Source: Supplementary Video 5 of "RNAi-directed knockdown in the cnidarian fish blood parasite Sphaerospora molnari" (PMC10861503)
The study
The authors isolate blood stages of the myxozoan Sphaerospora molnari from infected carp, keep them in short-term culture, soak them in double-stranded RNA (dsRNA) against either of two actin genes (ACT1, ACT2), and test gene expression, protein and cell movement. A blood stage is a primary cell containing secondary cells.

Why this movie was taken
It is a non-target control. The cells were soaked in dsRNA for GFP, a gene absent from this parasite, and filmed at 24 h, for comparison with untreated and actin-dsRNA cells. Live cells in a 96-well plate, inverted light microscope, 40x objective; greyscale transmitted light, no fluorescent marker, so nothing glows despite the GFP name. Single panel with many cells. The methods state recording at 29.97 frames per second for 60 s, with later editing; no clock is printed, and many frames are repeats, so real time per frame is uncertain. Scale bar 5 µm. The VEED.IO mark is from editing software.

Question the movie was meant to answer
How do the blood stages behave, in shape, surface and movement, after 24 h with non-target dsRNA?

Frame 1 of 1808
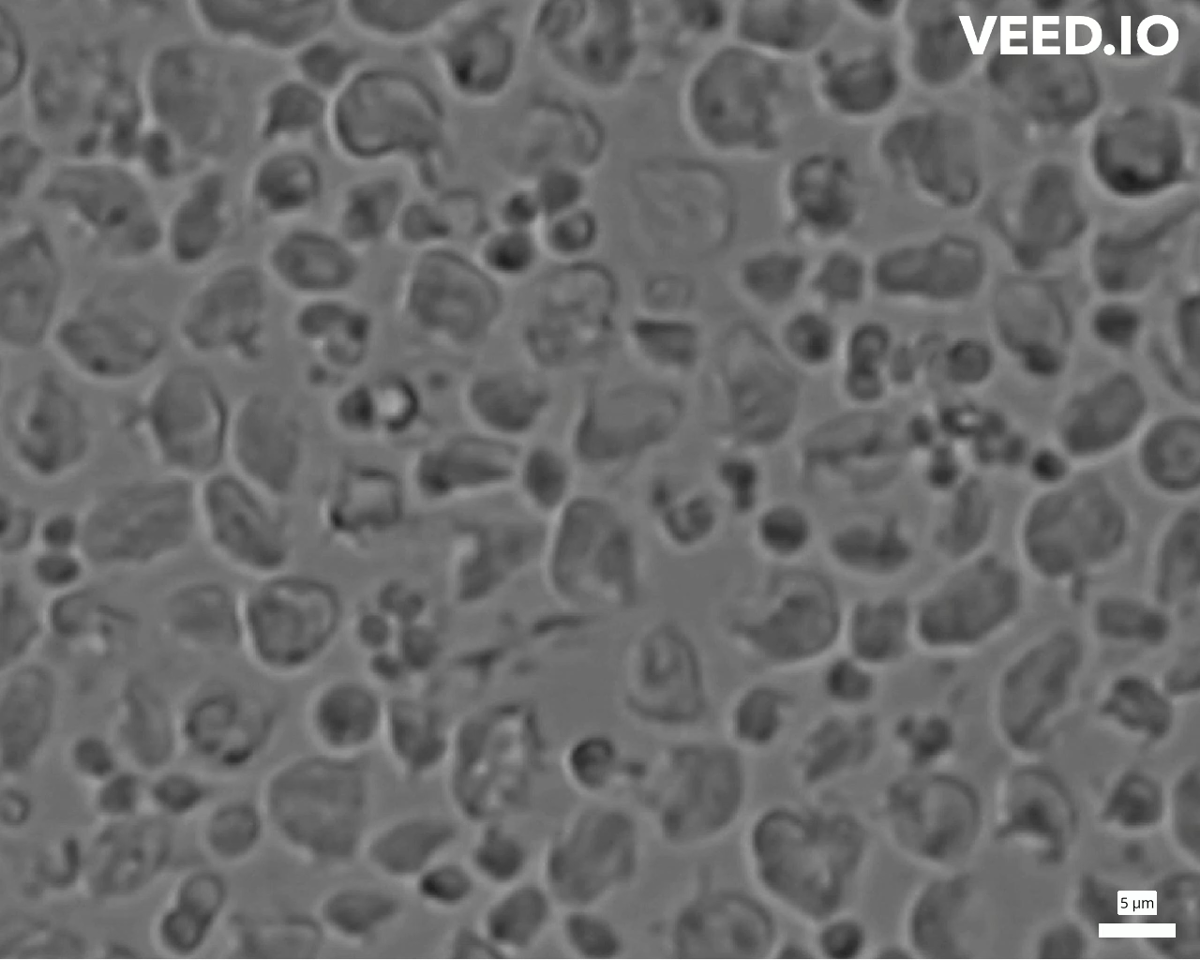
These are blood stages of *Sphaerospora molnari*, a cnidarian reduced to a microscopic parasite of carp. Each is a primary cell that carries living secondary cells inside its cytoplasm. In earlier work these stages moved almost constantly: folds of the primary cell's surface, rich in actin, rose and were reabsorbed within about a second, turning the cell on the spot without carrying it anywhere, and blocking actin let host leukocytes attach and lyse more of them (PMC5159882). Knocking down an actin gene could therefore affect folding, turning or both. Here the dsRNA matches GFP, which the parasite lacks, so the cells are exposed to dsRNA and 24 h of culture without losing an intended target.

The population is dense and varied. By the printed bar many larger cells are roughly 5–8 µm across, smaller than the published average of about 26 µm (range 8–49 µm), so absolute sizes need caution. They are angular, elongated or lobed rather than round, and a few bear a narrow tail or stalk, which may be a surface fold seen edge-on. Rounded contours inside several cells are probably secondary cells, though folds could look similar. Smooth, compact bodies of about 2–3 µm, some clustered, may be small stages, released secondary cells, fragments or residual host cells. A few pale, thin-edged cells could be flattened or dying. Shape alone cannot establish activity; later frames must show whether these surfaces move.

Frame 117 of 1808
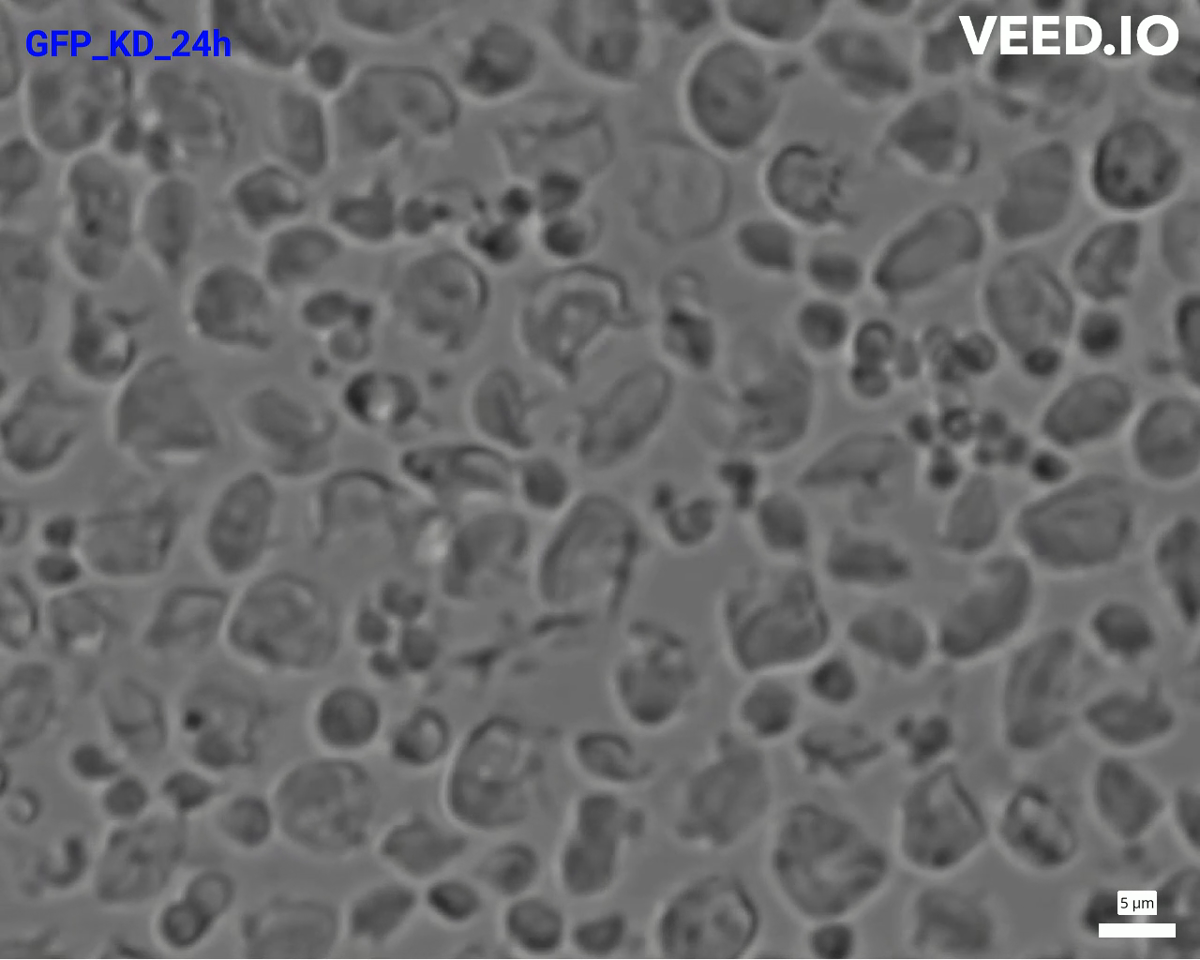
The larger blood stages are alive and motile: they keep remodelling their surfaces and turning, yet mostly stay beside the same neighbours. Near the central-right cluster of small bodies, a blunt, rod-like cell becomes a tilted oval, while a rounded cell with a short stalk loses it and becomes broad and angular. Another cell loses the narrow tail seen earlier, so such projections are temporary.

Most of the clustered small bodies hardly move, so flow or stage drift cannot explain the activity around them. This fits membrane fold-induced tumbling, described earlier in this parasite: folds of the primary cell, needing actin and probably a myosin, form at several places, push the cell round its own axis and are reabsorbed (PMC5159882). Turning is then a consequence of the folding, and each new outline mixes true reshaping with a new view of the same cell. Little net travel is expected, because that motion has no leading edge and works without grip on a substrate. Motility therefore persists after 24 h with GFP dsRNA, although only comparison with untreated cells can show whether it is fully normal.

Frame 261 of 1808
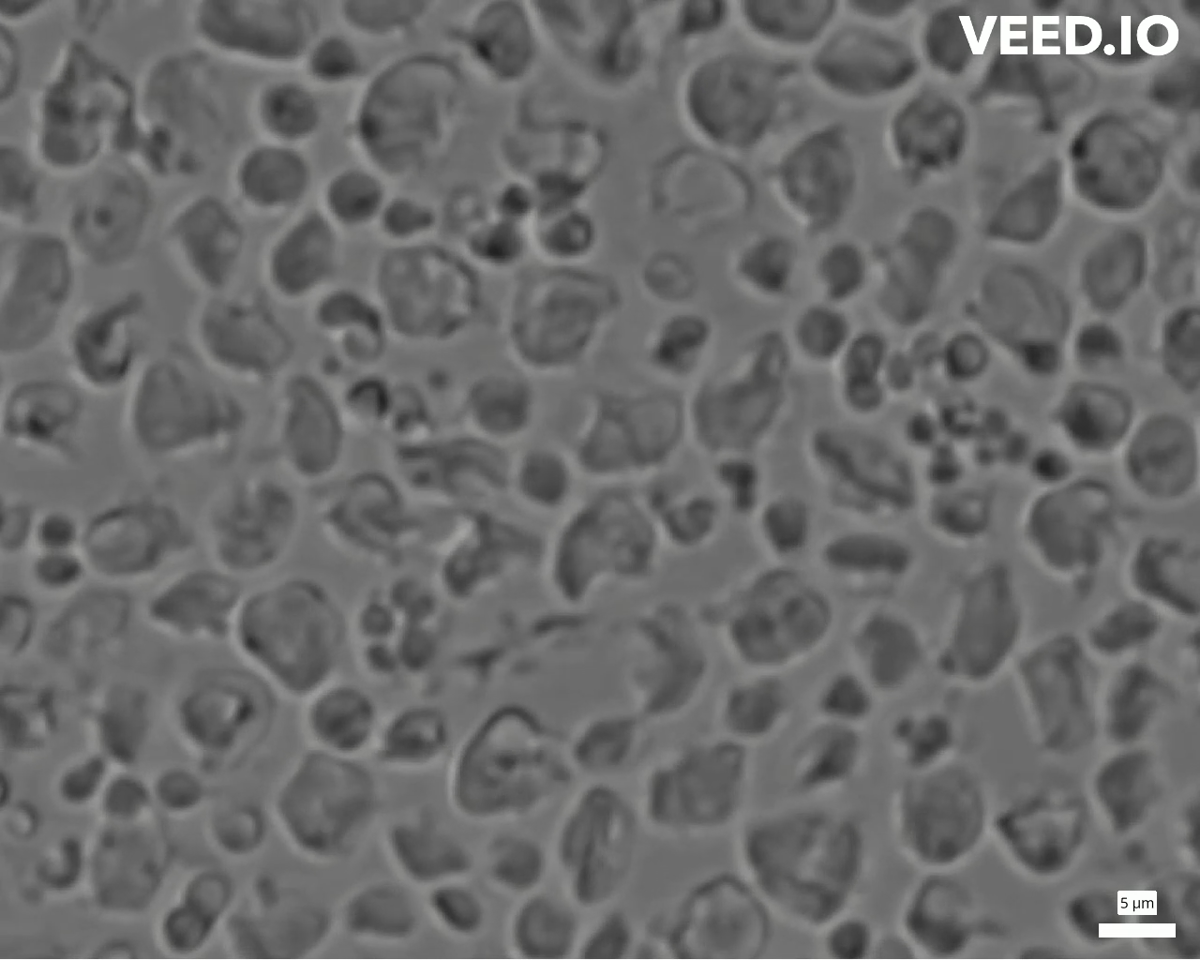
The blood stages keep cycling between spread, elongated and tapered forms, so their surface activity is sustained and reversible. Beside the cluster of tiny bodies, a pointed cell broadens into an oval, then narrows into a slim form with a dark ridge, probably a surface fold or the cell turning edge-on. Just above the cluster, a smooth rod develops a waist and swings upright. The waist alone does not show division, and no separation follows here.

Farther up, a round cell with a ruffled edge loses it and tapers at one end. That makes its ruffle more likely a passing actin-driven fold than fixed damage. Probably the cortex contracts in one place while cytoplasm is pushed into another, and the active site then shifts.

Several compact cells of about 3–4 µm outside the cluster also change between oval and angular, suggesting that some are living small stages. The clustered bodies stay largely in place and the larger cells keep their neighbours, so this effort still yields little travel.

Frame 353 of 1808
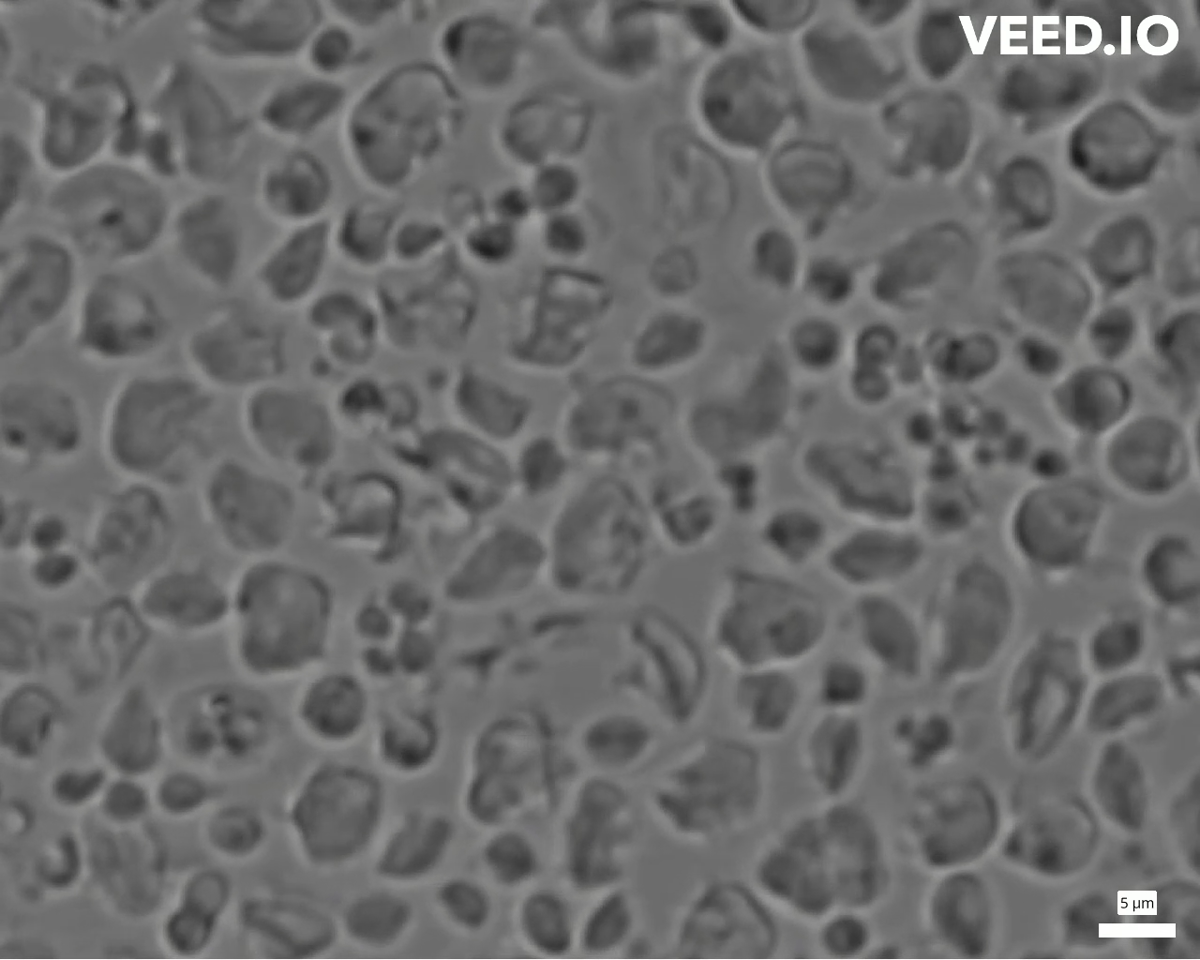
The blood stages put out and withdraw projections within a fraction of this interval, so the cortex is probably assembling and dismantling its actin support quickly. Just to the right of the tiny-body cluster, an oval cell extends a short tail, soon loses it, tapers on the opposite side and then rounds up. Its larger neighbour below draws in a ragged edge and stays smoother. Left of the cluster, the slim, ridged cell opens into a broad, angular form and narrows again, though rolling may contribute.

The waisted cell above the cluster becomes a broad oval without separating, which strengthens the case that its waist was a passing constriction or fold rather than division. One pale, thin-edged cell in the upper field also changes from a rounded to a long, folded outline. Its paleness is therefore weak evidence of death; it may simply be thin or out of focus. Activity remains widespread, with little net travel.

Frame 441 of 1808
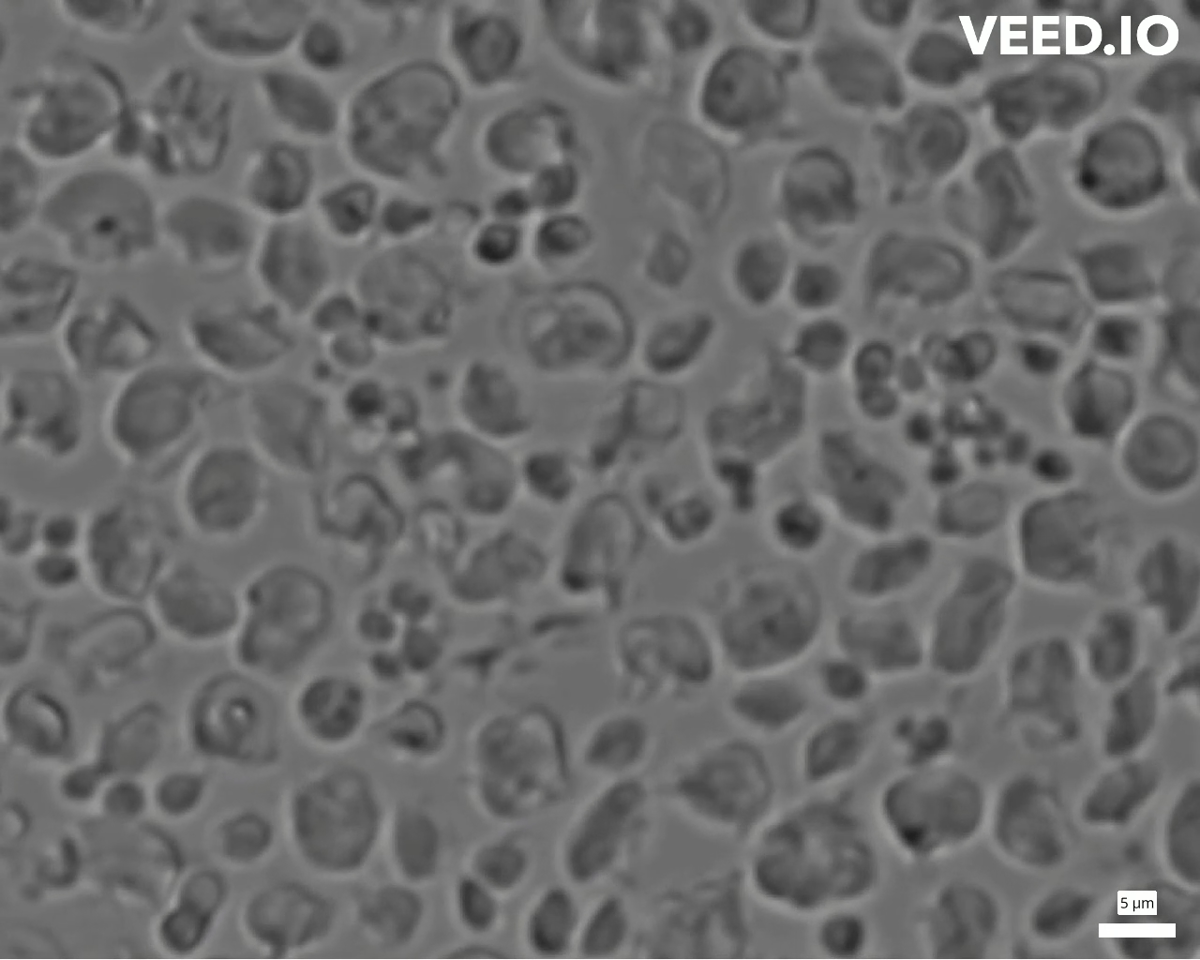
The primary cells are raising and reabsorbing folds rhythmically. Below and right of the tiny-body cluster, a large cell keeps a smooth, domed left side while a tail-like fold at its lower right extends and shortens about every 16–20 frames, nominally 0.5–0.7 s. That pace fits the 0.5–1 s in which folds retract in earlier recordings (PMC5159882). Cycles of actin assembly and contraction probably power it, although neither is labelled here.

The same turning and unfolding gives better views of what the cells carry. In the upper centre, a boxy, folded cell opens early in the interval into a smooth oval and stays open, with a rounded outline inside that is probably a secondary cell. Toward the lower left, a cell that held a dark clump comes to show a ring around a central spot, perhaps a secondary cell with its nucleus. Rolling or a shift in focus could expose it, so this is not evidence of a new cell forming.

Activity is uneven: a round cell with dark marginal granules, farther up and to the right, keeps its outline nearly unchanged while its neighbours deform, so roundness alone need not mean damage.

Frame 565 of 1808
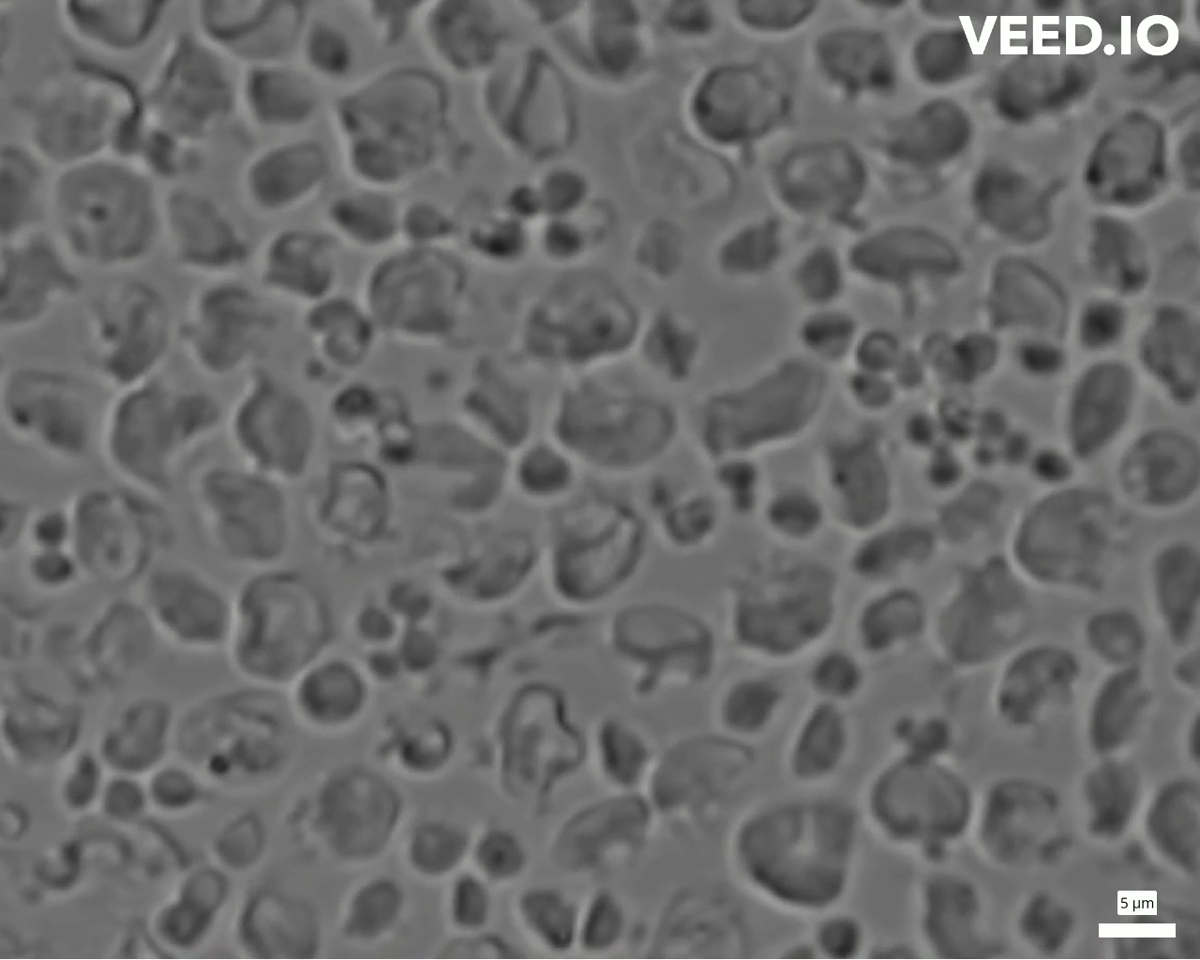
The round cell with dark marginal granules now joins in: it keeps its outline for the first half of the interval, then becomes angular and elongated with its granules still at the edge. Its roundness was therefore a pause, not lasting inactivity or damage.

Several primary cells also become polarised for a time, with a smooth dome on one side and a stalk or ragged edge on the other. Just above the tiny-body cluster, the cell with the ragged foot first smooths into an oval, then flattens on one side and extends a thin stalk there. Its upper-left neighbour also grows a tail, which then shortens. Below and right of the cluster, the large cell keeps its left side domed through the whole interval while folds come and go on its right. Probably actin assembly or contraction is concentrated on one side while the opposite cortex stays smooth. Even this lasting one-sidedness does not carry the cell anywhere, so it is not the front of a crawling cell.

In the lower right, a large lumpy cell smooths into a wedge, so many of its bulges were probably surface folds rather than secondary cells.

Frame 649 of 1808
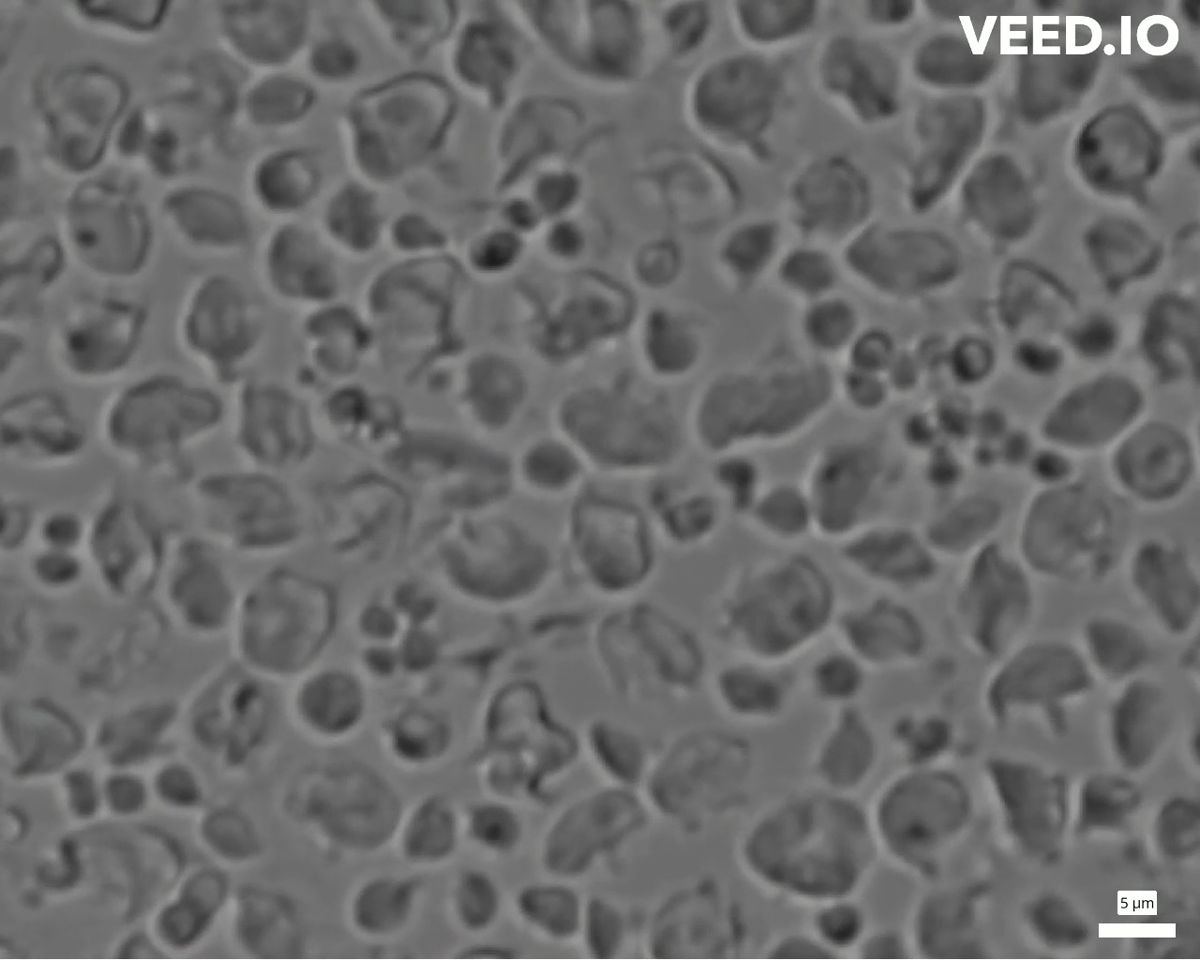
The blood stages are turning as well as deforming, and one cell lets the two be separated. Right of the tiny-body cluster, a smooth oval primary cell first tips slightly more upright, then swings clockwise until it lies obliquely, with little change in outline. Its near neighbours do not turn with it, so flow is an unlikely cause; small cortical movements out of view probably drive it.

The domed cell above the cluster loses its stalk, shows one again on the same side midway, then loses it and becomes spindle-shaped. Its cortex may reuse a favoured site for actin assembly, although rolling could hide and re-expose a lasting stalk.

Farther up, an oval cell draws out into a club with a tapering tail and keeps that form for the second half of the interval, so some polarised shapes outlast the briefest projections. The cell with marginal granules rounds up again, its granules gathering toward one side, and later shows a short tail: its angular form was reversible too.

